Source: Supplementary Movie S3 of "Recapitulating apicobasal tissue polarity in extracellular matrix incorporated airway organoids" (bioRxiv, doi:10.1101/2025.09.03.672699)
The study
The authors combine about 1,000 human bronchial epithelial cells with microparticles of decellularized human airway matrix (dECM) and differentiate them for three weeks. The organoids are designed to have the ciliated apical side facing outward and matrix inside. The authors examine cell types, organoid motility and cryopreservation.

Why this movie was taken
It belongs to a set (S1-3) used for the label-free motility assay. Mature organoids (day 21-28) sit in medium with HEPES in a flat-bottom 96-well plate, without hydrogel, and several are filmed together. It appears to be an untreated control; the file has no caption, and the dECM donor is not stated. Single brightfield panel, no fluorescent marker. Coloured lines are overlaid organoid-centroid trajectories from tracking software; they report no stain, and colours can repeat. The methods give 5 frames per second for acquisition; this file has 300 frames, and its clock runs from 00:01 to 05:00 (min:s), about 1 s per frame. A white scale bar is shown without a printed length (probably 500 µm, as in the related figure; unsure).

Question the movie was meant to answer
Do the organoids change position on a flat surface over five minutes, and if so, how?

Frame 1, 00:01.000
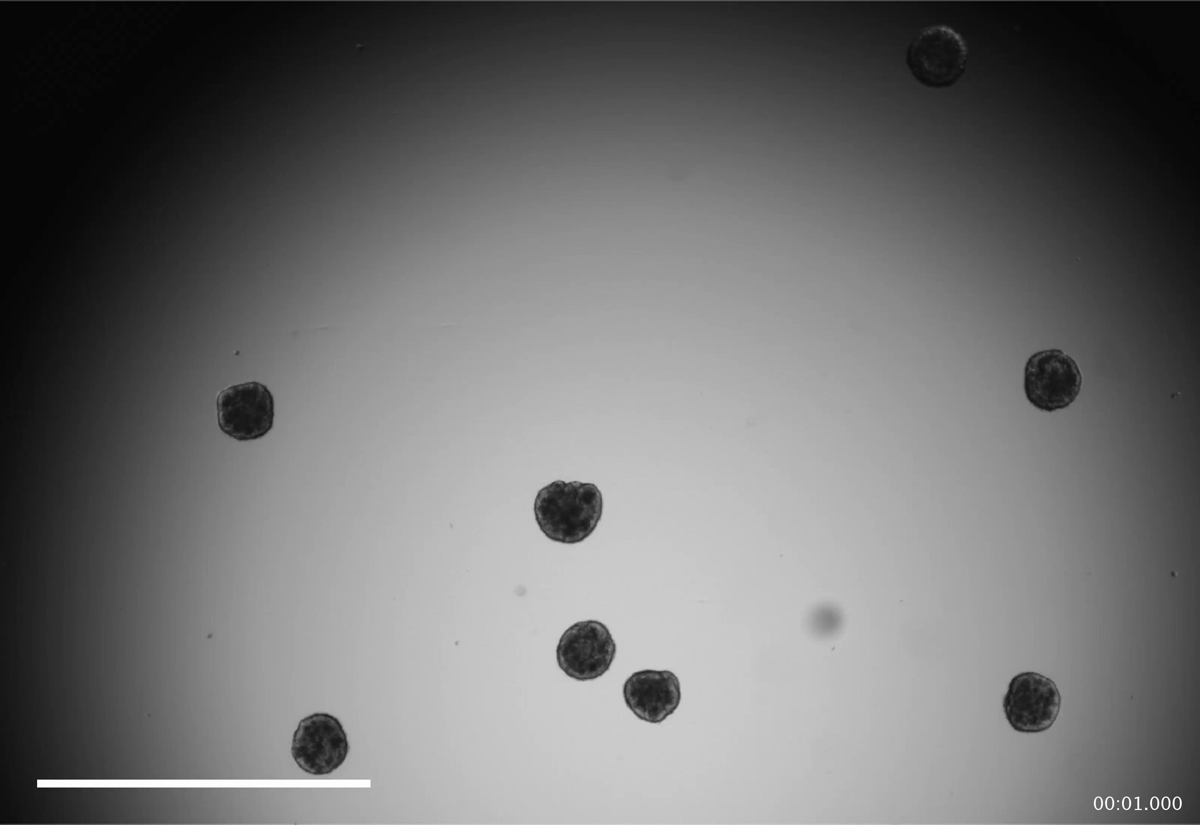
Eight living airway organoids rest separately in medium, each a ball of human bronchial epithelium built around fragments of decellularized airway matrix. In the intended apical-out arrangement, multiciliated cells face the medium among secretory cells, while basal cells lie inward against the matrix. In human airway, motile cilia beat roughly ten times a second, driven by axonemal dynein, and push mucus along a fixed tissue. Here the tissue is free, so the same stroke should push the organoid against fluid or plate. The outcome depends on how cilia are distributed and aligned: imbalanced forces would give translation, a net torque would give spinning or circling, and opposing patches could cancel. The assay therefore reads whole-organoid displacement as an indirect measure of coordinated ciliary work; drift or convection could also move organoids, but would tend to carry neighbours together.

At this first time point the organoids are compact and intact, with a thin paler rim, probably epithelium, around a dark, mottled interior where dense cells and matrix absorb or scatter light. Most are nearly round, but the central one is notched and lobed, an asymmetry that could bias its propulsion and will help reveal rotation. Cilia are not resolved, and no trajectory has accumulated, so motility is still untested.

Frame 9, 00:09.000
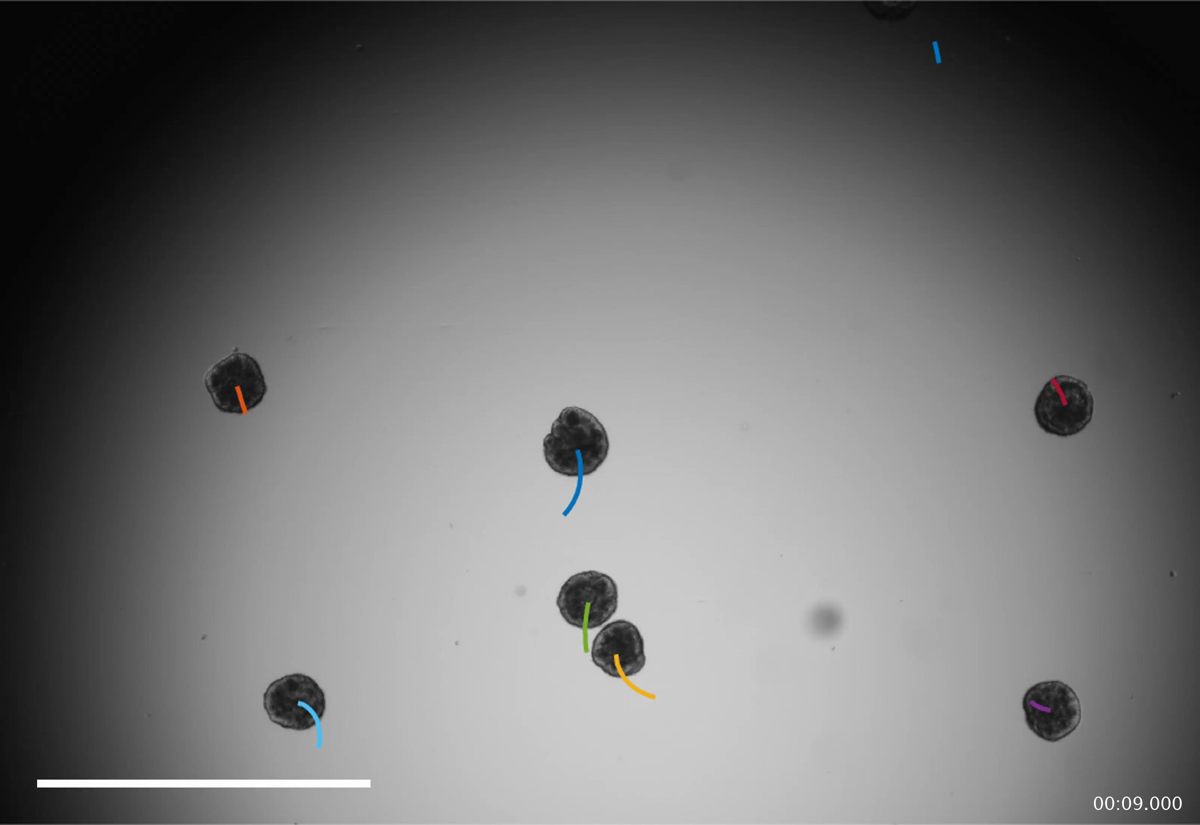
The organoids are already motile: all eight shift within eight seconds, probably because each one's cilia push with a net imbalance against the medium or plate. The central organoid travels about one body diameter, whereas the left one and the two on the right move only about a third to half a diameter, and the right-hand two head away from the others. Most surrounding specks stay put. That rules out stage drift and makes a uniform current unlikely, though not a local swirl.

Rotation is the stronger clue. The central organoid's notches swing counterclockwise as its path bends the same way, whereas the smaller lobed one below turns clockwise along a clockwise curve. A body-fixed thrust combined with a torque would produce this coupling, so each organoid's ciliary layout probably sets its turning sense. The smaller one also closes on its round neighbour until their rims nearly touch, where flow or contact could alter both paths. The uppermost organoid is leaving view, so its track stops for lack of detection, not motility.

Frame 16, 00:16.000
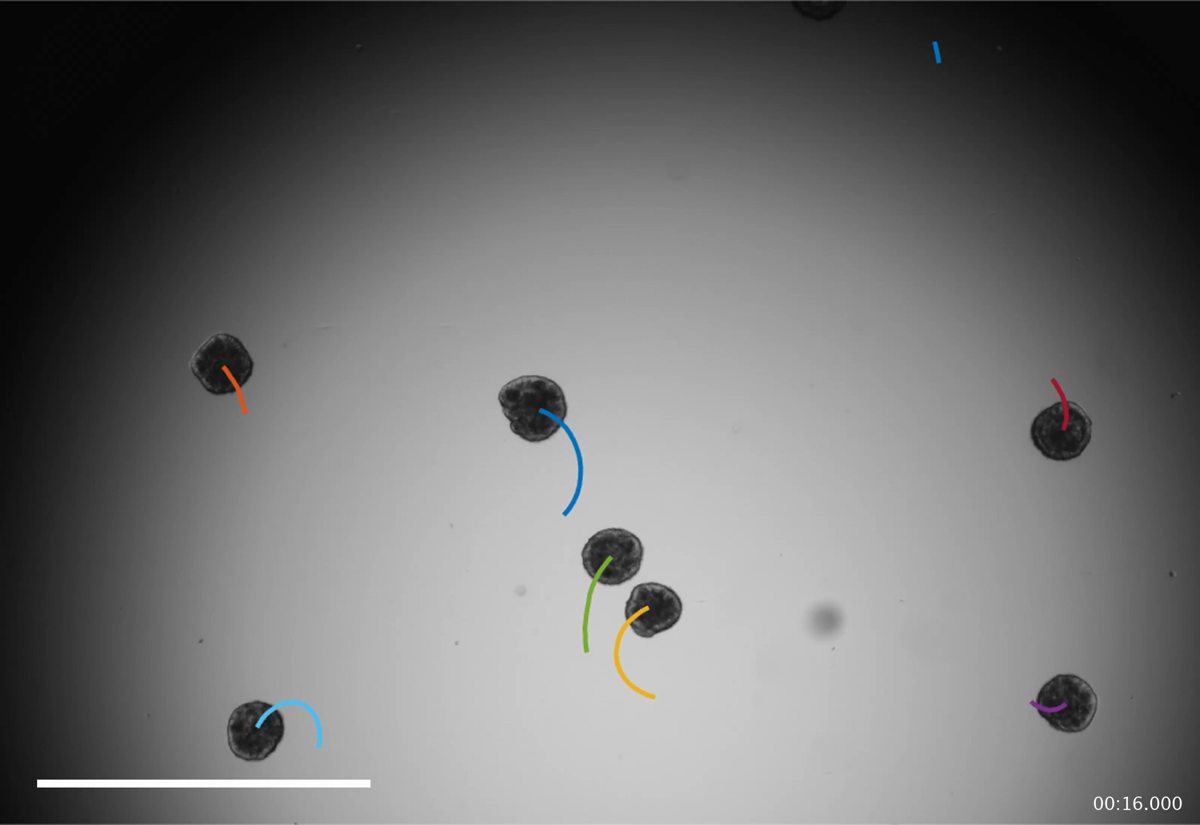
The organoids keep their curved courses, so each cilia-driven thrust seems to come with a persistent torque. The central organoid's notches swing further counterclockwise as its path bends, which supports the body-fixed propulsion inferred earlier, and the lower-left organoid has already turned through roughly a half-circle. Both turning senses occur across the field: the upper-right organoid curves clockwise, while its slower lower-right neighbour curves counterclockwise. A single shared swirl cannot readily explain that mix. More likely, handedness reflects how ciliated patches are arranged on each organoid and which side faces the plate.

The close pair travels side by side without fusing, and its gap widens slightly. The round partner, whose path was nearly straight, now bends clockwise like its lobed neighbour. Cilia-driven flow between them may have steered it, although its own torque could do the same. The uppermost organoid is not simply leaving view, as I said earlier: it has turned and skirts the field edge, still moving although its track has stopped.

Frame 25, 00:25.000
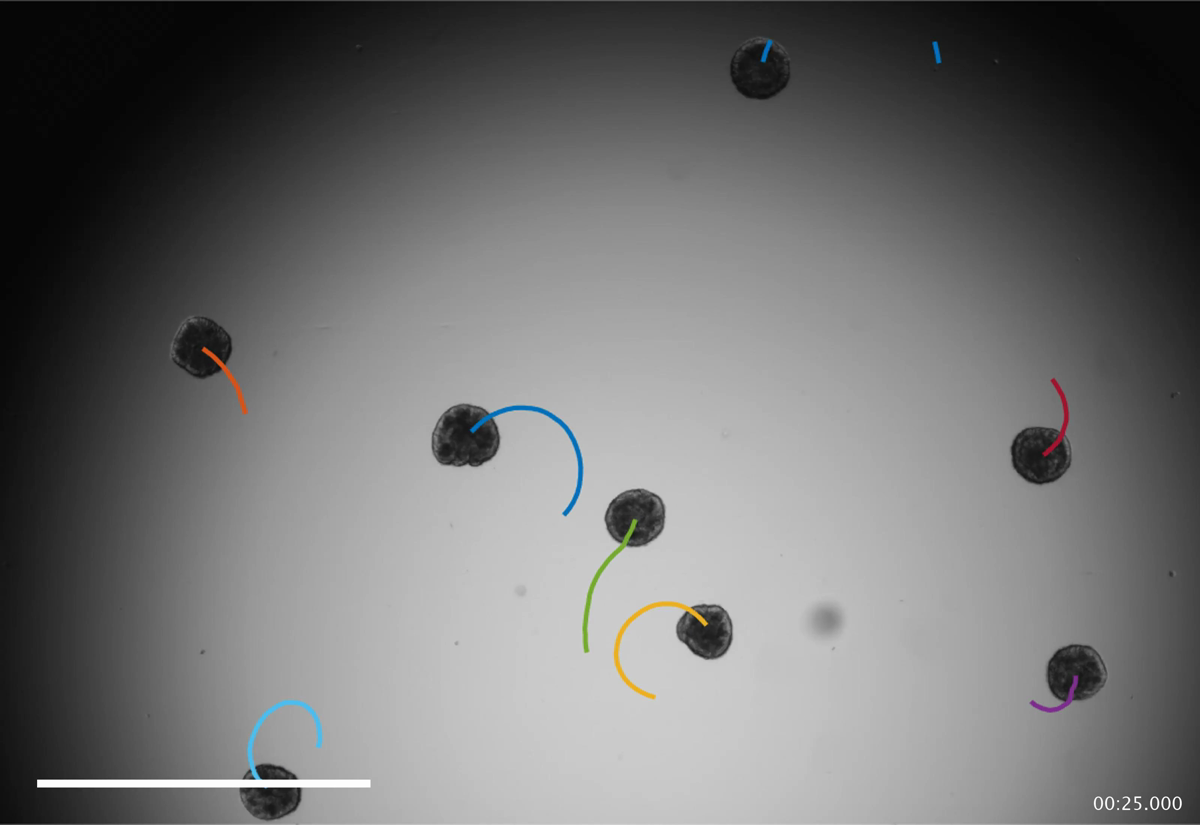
The close pair parts, and the round organoid's response helps explain its earlier turn. Its clockwise bend happened alongside the lobed neighbour. As the gap opens, its path swings back counterclockwise while the neighbour keeps circling clockwise. Flow from the neighbour's cilia, or brief contact, therefore probably steered it for a few seconds, which now seems likelier than a built-in clockwise torque. The two separate cleanly, so there is no sign of lasting adhesion between their epithelia.

Away from neighbours, turning sense persists. The central organoid has reversed its heading, and its notches rotate counterclockwise along with the path, as expected if the ciliary thrust stays fixed to the tissue. The uppermost organoid comes back into view, having turned from outward to inward, again counterclockwise; its new track belongs to the same organoid. The lower-right organoid advances somewhat faster than before, so propulsion is not strictly constant, perhaps because its contact with the plate or tilt changes.

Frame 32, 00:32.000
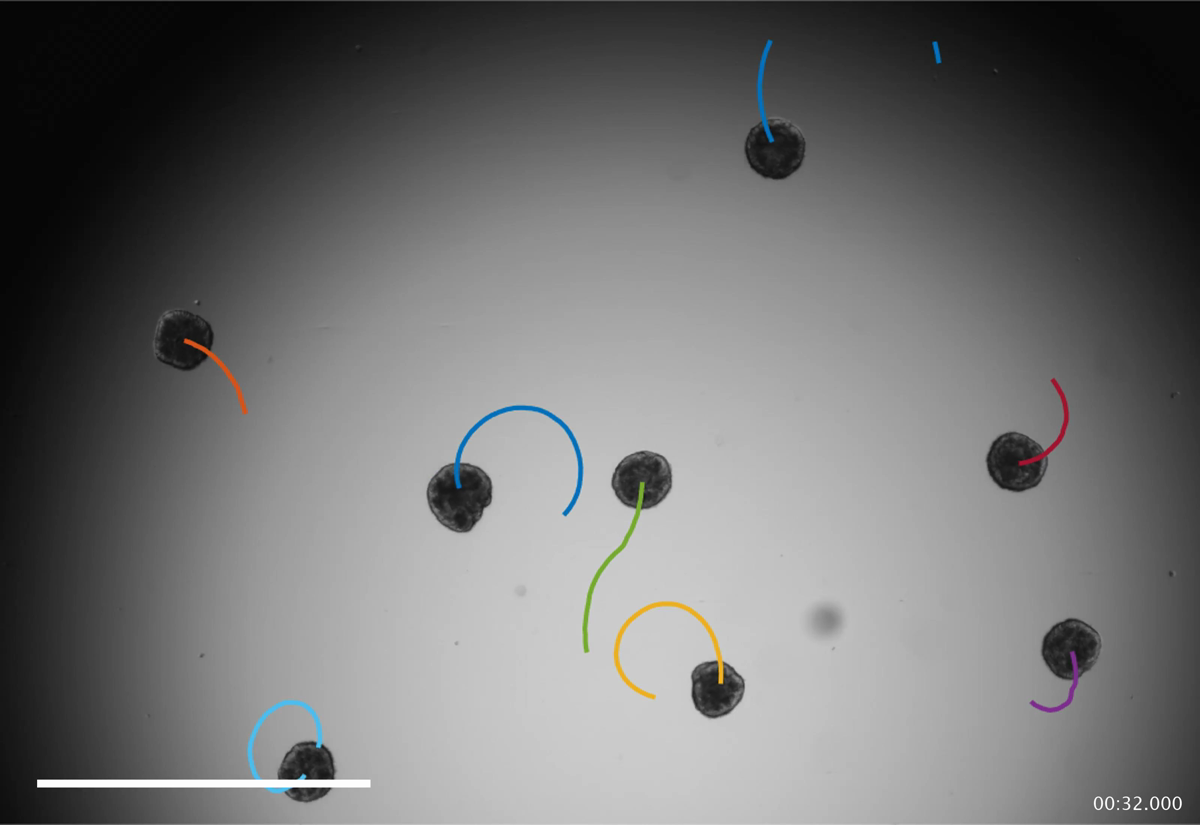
The organoids are now settling into circles, as expected if each ciliated epithelium delivers a steady thrust and a steady torque. The lower-left organoid has nearly closed its counterclockwise loop and comes back beside its starting point, so even strong propulsion can yield little net displacement. The central and lobed organoids travel at broadly similar speeds on wider arcs, in opposite senses, so loop size probably reflects the balance of torque to thrust rather than ciliary power alone. The central organoid's notch swings from its underside toward one flank by about the angle its heading turns, again pointing to body-fixed propulsion.

The uppermost organoid is the fastest, covering more than a body diameter in seven seconds on a gentle curve, while the left one creeps. Differences in ciliated-cell number, beat alignment or drag near the plate could explain this spread. The round organoid, now clear of its lobed partner, runs almost straight and has returned to within about ten degrees of its heading before the encounter. That recovery supports a transient neighbour effect rather than a lasting change in its own torque.

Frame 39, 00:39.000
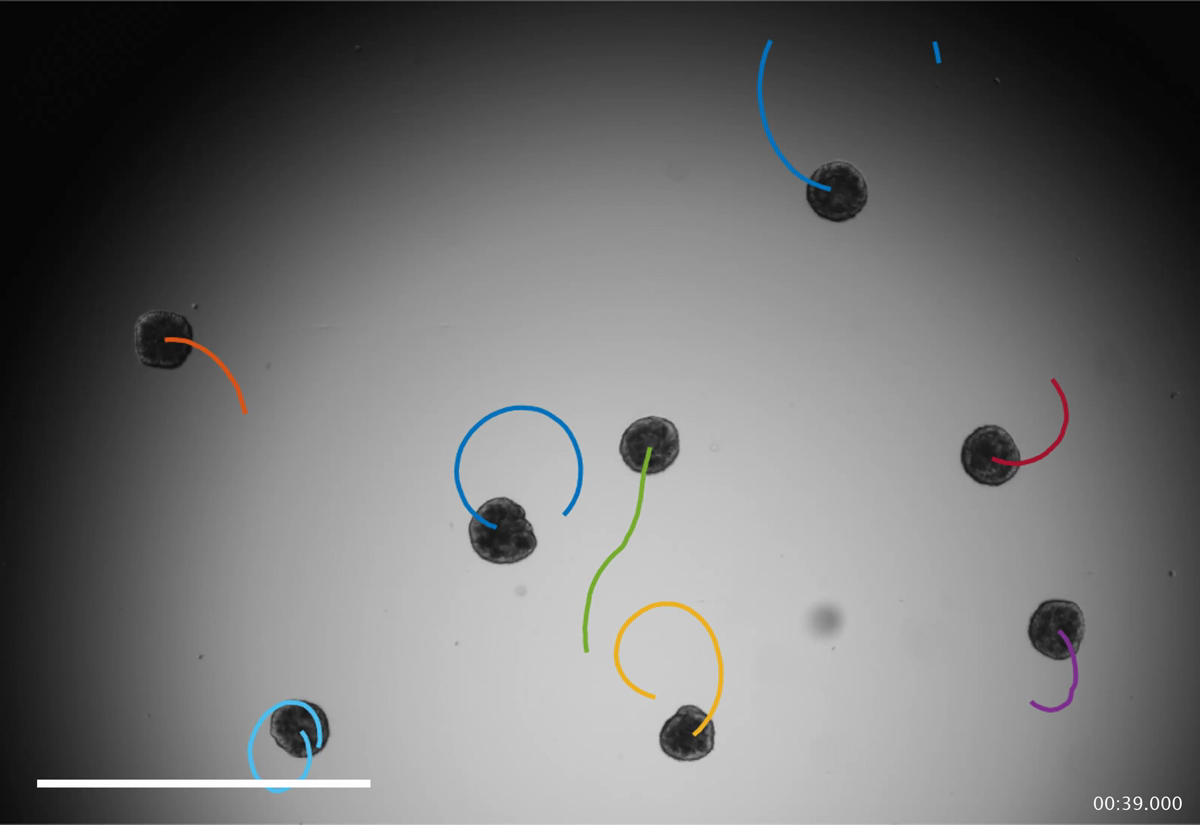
The lower-left organoid is now on its second counterclockwise lap, so its ciliary drive probably keeps both thrust and torque going for longer than one turn. The new lap runs slightly inside the first, meaning the orbit is nearly but not exactly repeated. The lobed organoid departs further: it still circles clockwise, but its path swings wide of its starting point instead of closing. Its thrust-to-torque ratio may have shifted, through changing tilt or plate contact, or its early arc may have been distorted beside the round neighbour. The central organoid has completed roughly three-quarters of its circle, its notch still turning with its heading.

The round organoid's heading hardly changes over these seven seconds. Away from its neighbour it thrusts with little net torque, which would make it easy to deflect. The left organoid still creeps, while the uppermost remains fastest and curves more tightly.

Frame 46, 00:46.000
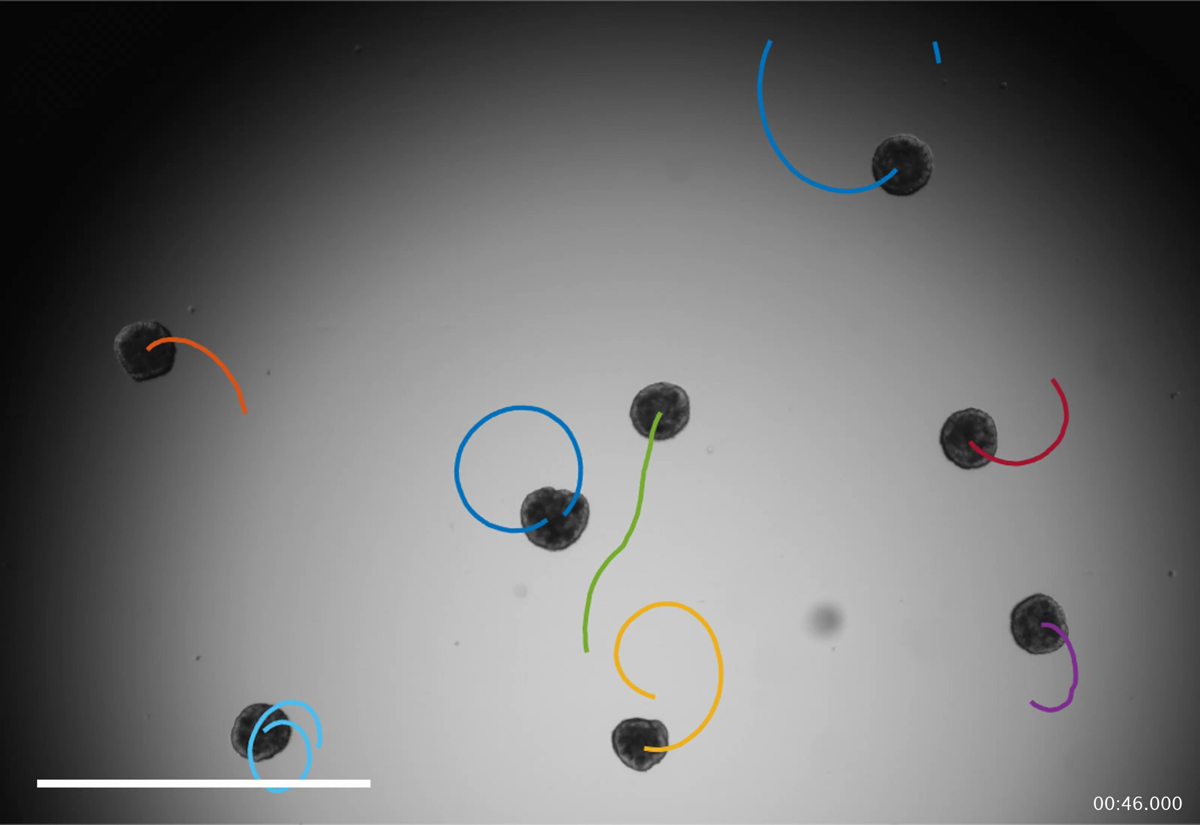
The central organoid has almost closed its counterclockwise circle in about 45 seconds, ending roughly a quarter of a body diameter from its start, and its notch has swung on toward its upper side as its heading turned. Such a near-repeat suggests its ciliated patches held an almost constant thrust-to-torque ratio for the whole lap, with little time lost to random reorientation. The lower-left organoid holds its turning sense too, but the top of its second lap lies about a third of a body diameter below the first and came about 33 seconds after it, so the orbit is being displaced. The lobed organoid keeps turning clockwise, passing nearly a body diameter outside its starting point.

The left organoid separates speed from turning: it still creeps, yet its heading has swung from sideways to obliquely downward. Weak net thrust can therefore accompany a clear torque, perhaps because opposing patches cancel for translation but not for rotation. The round organoid shows the opposite balance, advancing nearly straight. Five organoids now turn counterclockwise and two clockwise, too few to infer a shared handedness.

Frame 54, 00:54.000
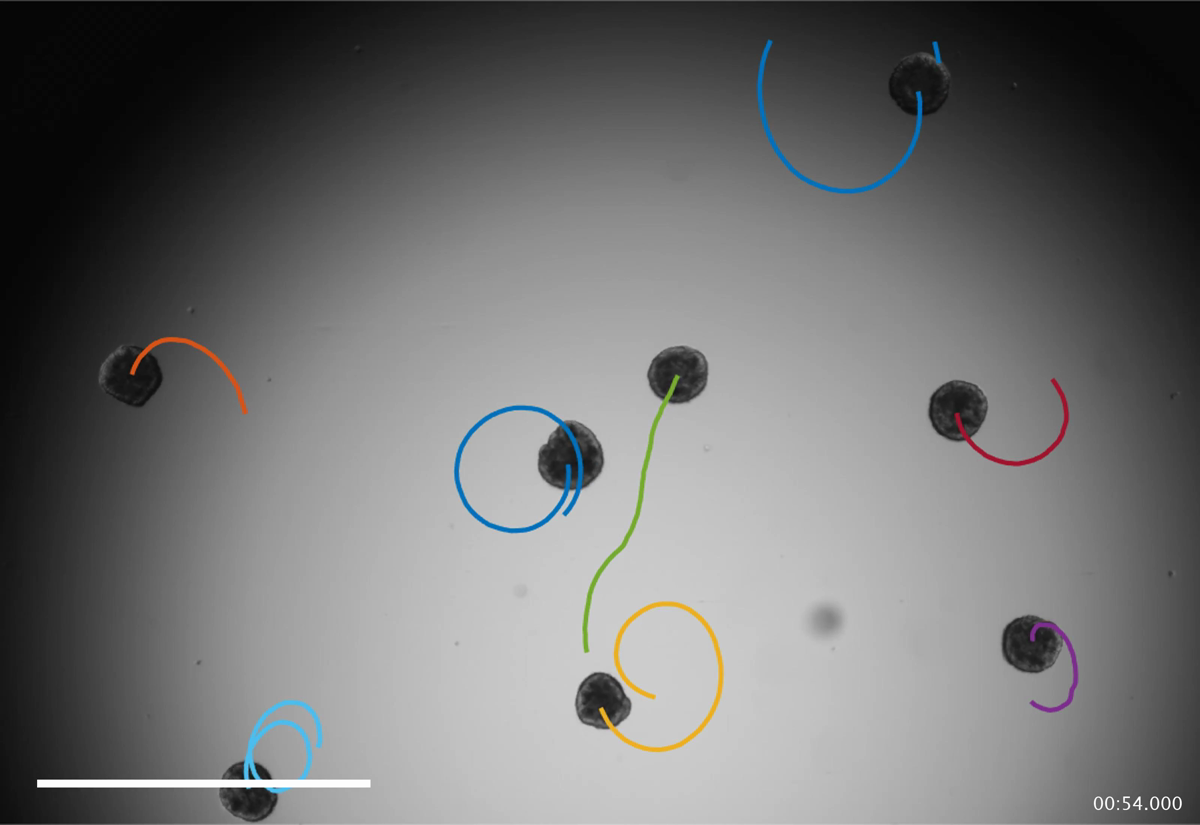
The central organoid passes its starting point and begins a second counterclockwise lap only about 0.15 body diameter inside the first, its notch swinging from the upper side toward the left flank. Its ciliary layout therefore still gives nearly the same balance of thrust and torque. The uppermost organoid approaches its original exit point, heading outward again, so it has almost completed a larger, faster loop.

The lower-left organoid runs fairly straight downward and crosses outside its first loop. Its second lap is thus lower than the first, not simply smaller: the turning persists while the orbit moves. Uneven thrust as the body rotates, a changing tilt or plate contact, or weak local flow could carry it. The lower-right organoid turns from leftward to downward while moving only about a third of a diameter, another case of weak thrust with clear torque. The round organoid now veers slightly clockwise, without contact, so near-zero net torque still fits it best.

